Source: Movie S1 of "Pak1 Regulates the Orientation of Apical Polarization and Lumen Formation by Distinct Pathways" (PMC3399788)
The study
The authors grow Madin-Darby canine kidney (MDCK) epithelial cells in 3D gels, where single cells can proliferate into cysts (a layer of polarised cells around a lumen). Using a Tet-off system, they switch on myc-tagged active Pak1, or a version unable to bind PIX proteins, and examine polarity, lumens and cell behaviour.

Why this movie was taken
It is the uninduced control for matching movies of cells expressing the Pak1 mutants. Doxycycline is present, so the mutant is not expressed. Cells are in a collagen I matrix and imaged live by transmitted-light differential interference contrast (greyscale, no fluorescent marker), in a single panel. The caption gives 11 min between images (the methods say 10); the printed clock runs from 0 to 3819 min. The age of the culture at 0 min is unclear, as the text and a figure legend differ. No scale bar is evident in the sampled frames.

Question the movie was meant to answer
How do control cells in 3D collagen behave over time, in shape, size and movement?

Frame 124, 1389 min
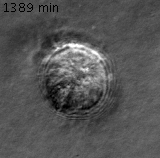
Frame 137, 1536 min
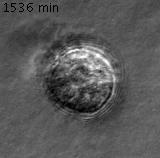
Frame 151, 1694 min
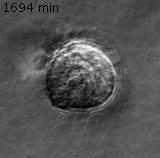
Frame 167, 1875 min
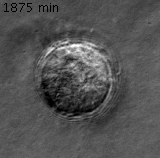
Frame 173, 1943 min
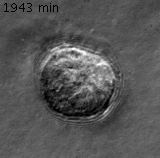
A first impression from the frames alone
The cells switch from sliding past one another to turning together as a nearly solid ball for about 18 h. Seen: before about 1250 min, contacts shift around a flank body that stays in place. From about 1265 to 2340 min the interior turns anticlockwise as viewed at about 5-8° per image, roughly one and a half turns, while the gel stays still. Inner and outer zones turn at similar rates and no lumen is resolved. Known: coherent rotation is reported in other epithelial clusters such as mammary acini (PMC4686989). Inference: a filled ball turning rigidly means the core is carried along through junctions. The late onset, after compaction, suggests cells must first lock together before shared crawling becomes persistent. The background does not mention rotation, so the induced Pak1 movies should be scored for it.

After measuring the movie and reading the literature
Control kidney cell ball spins, then stops
One control ball of kidney cells in collagen turned in one direction for about 18 hours and then stopped while it kept growing; the source paper already says that such control balls rotate, and the turning is not fully rigid.

What could not be tested comes first. The claim of a filled ball locked by its junctions needs nuclear tracks in 3D and an adhesion test; neither is possible in a single unlabelled DIC plane. The one rigidity test that could be run went against the strong wording. When real frames of the stationary ball are turned by exactly 5°, 0.80 of local motions fit rigid rotation. In the turning cluster only 0.45 to 0.64 do. The inner ring leads the 0.6-0.8 R ring by 1.4° per image (95% interval 0.4 to 2.4). Some of this may be motion out of plane, so it does not prove that cells swap neighbours.

What is seen, in 1 of 1 control cluster, is a sustained anticlockwise turn over about frames 112-206. Rates are 4.4-7.5° per image out to 0.8 of the radius, positive in every frame pair, with alignment far above unrelated pairs. The total is 1.2 to 1.5 turns. The gel outside turns 0.0° in 10 of 10 steps.

The phase before is not plain sliding: the inner region turns one way and then the other while the outer part barely moves. Rounding comes first, but by tens of frames, so the timing does not show that compaction triggers rotation.

After frame ~204 rotation falls to near zero and stays there for the last ~125 frames, with texture still well matched and the ball still growing. The cause of the stop is untested.

Across movies, sustained rotation appears in 2 of 3. The ΔPIX cluster (S3) turns clockwise by about 400°, but with clear shear, an inner lead of 3.7° per image, so it is not a solid ball. It slows before its late protrusion appears. The CA-Pak1 cluster (S2) shows no net turn, though its irregular shape weakens that test.

The rotation is already in the source paper: 'extensive and persistent rotational movements' in control cysts, citing this movie, rare with CA-Pak1 and seen with ΔPIX. Fig. 4 shows only stills. Figs 1 and 3 show that fixed 4-day controls have central apical surfaces or lumens, which makes 'filled' doubtful. Outside the source, the nearest paper opened, PMC12714399, describes rotating and non-rotating MDCK cysts in collagen I, and PMC10039078 shows persistent spheroid rotation with near-rigid correlations and added waves.

What is left is a footnote: start time, stop time and rate in one cluster, and a caution that 'persistent' does not cover the last third of this movie. A z-stack with nuclear and apical markers across the stop would be needed to say more.

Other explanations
(1) Shell seen through its caps, core not carried: about 35%, not excluded. One DIC plane cannot decide. For: persistent leftward texture drift 0.4-0.8 px/image suggests a tilted axis or off-centre plane; stained 4-day controls have central lumens. Against: nothing decisive, as an undetected lumen in DIC is weak evidence. (2) Early phase is partly tumbling about other axes and not simple sliding: about 40%. For: inner rotation of both signs, poor in-plane fit 0.22-0.25 at frames 90-112. Against: a flank body stays put, which whole-ball tumbling would move. (3) Arrest is the axis tipping out of plane: about 10%. Against: texture remains matched and nearly still to the end. (4) Drift, stage rotation or processing: under 2%. Against: gel 0.0° in 10 of 10 steps, unrelated-pair null, opposite sense in S3 and none in S2.

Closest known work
Nearest opened besides the source (PMC3399788, opened; same movie, rotation stated): PMC12714399 (opened, passages) - MDCK cysts in collagen I are non-rotational or rotational before HGF and many turn invasive after it. Same cells and gel; differs in using HGF, ten 10-min cycles and no tracking of one cyst from onset to arrest. PMC10039078 (opened, passages): persistent rotation of 3D spheroids with cell tracking; correlations agree with rigid-body rotation, plus a velocity wave, so non-rigid components are also known. PMC10903482 (opened, passages): mammary alveoli rotate in collagen in either sense; jamming or adhesion maturation discussed as ending migration. PMC4686989 (opened, passages): model of solid-like and fluid-like coherent rotation; cites Marmaras 2010 on rotating lumen-forming MDCK aggregates. Tanner 2012 (PMC3277511) and the id tried for Wang 2013 could not be opened. Left as new: only the start and stop times, rate and incomplete rigidity in one control cluster.

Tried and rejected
Block matching without removing static shading gave 332° in total and lower rates, with outer-zone rates below inner (4.4, 4.2, 2.9°/image); fixed fringes explain part of this, so the corrected version was preferred, but it is reported because it also points to an inner lead. Two-image lags in the outermost ring read near zero in two epochs (0.1 and -0.3°/image), and three-image lags mostly lost the signal outside the inner ring: fringes or lost texture, not evidence for rigidity. Idea that S3 slows because a protrusion grows: dropped, since the rate already falls (-5.7 to -3.5°/image) at frames 221-240, before the protrusion seen at frame 253. Idea that S3 starts only after rounding: weakened, since weak clockwise bias is already present at frames 121-160. Neighbour exchange, lumen and axis direction could not be measured at 160 x 158 px, single plane, no nuclear label.

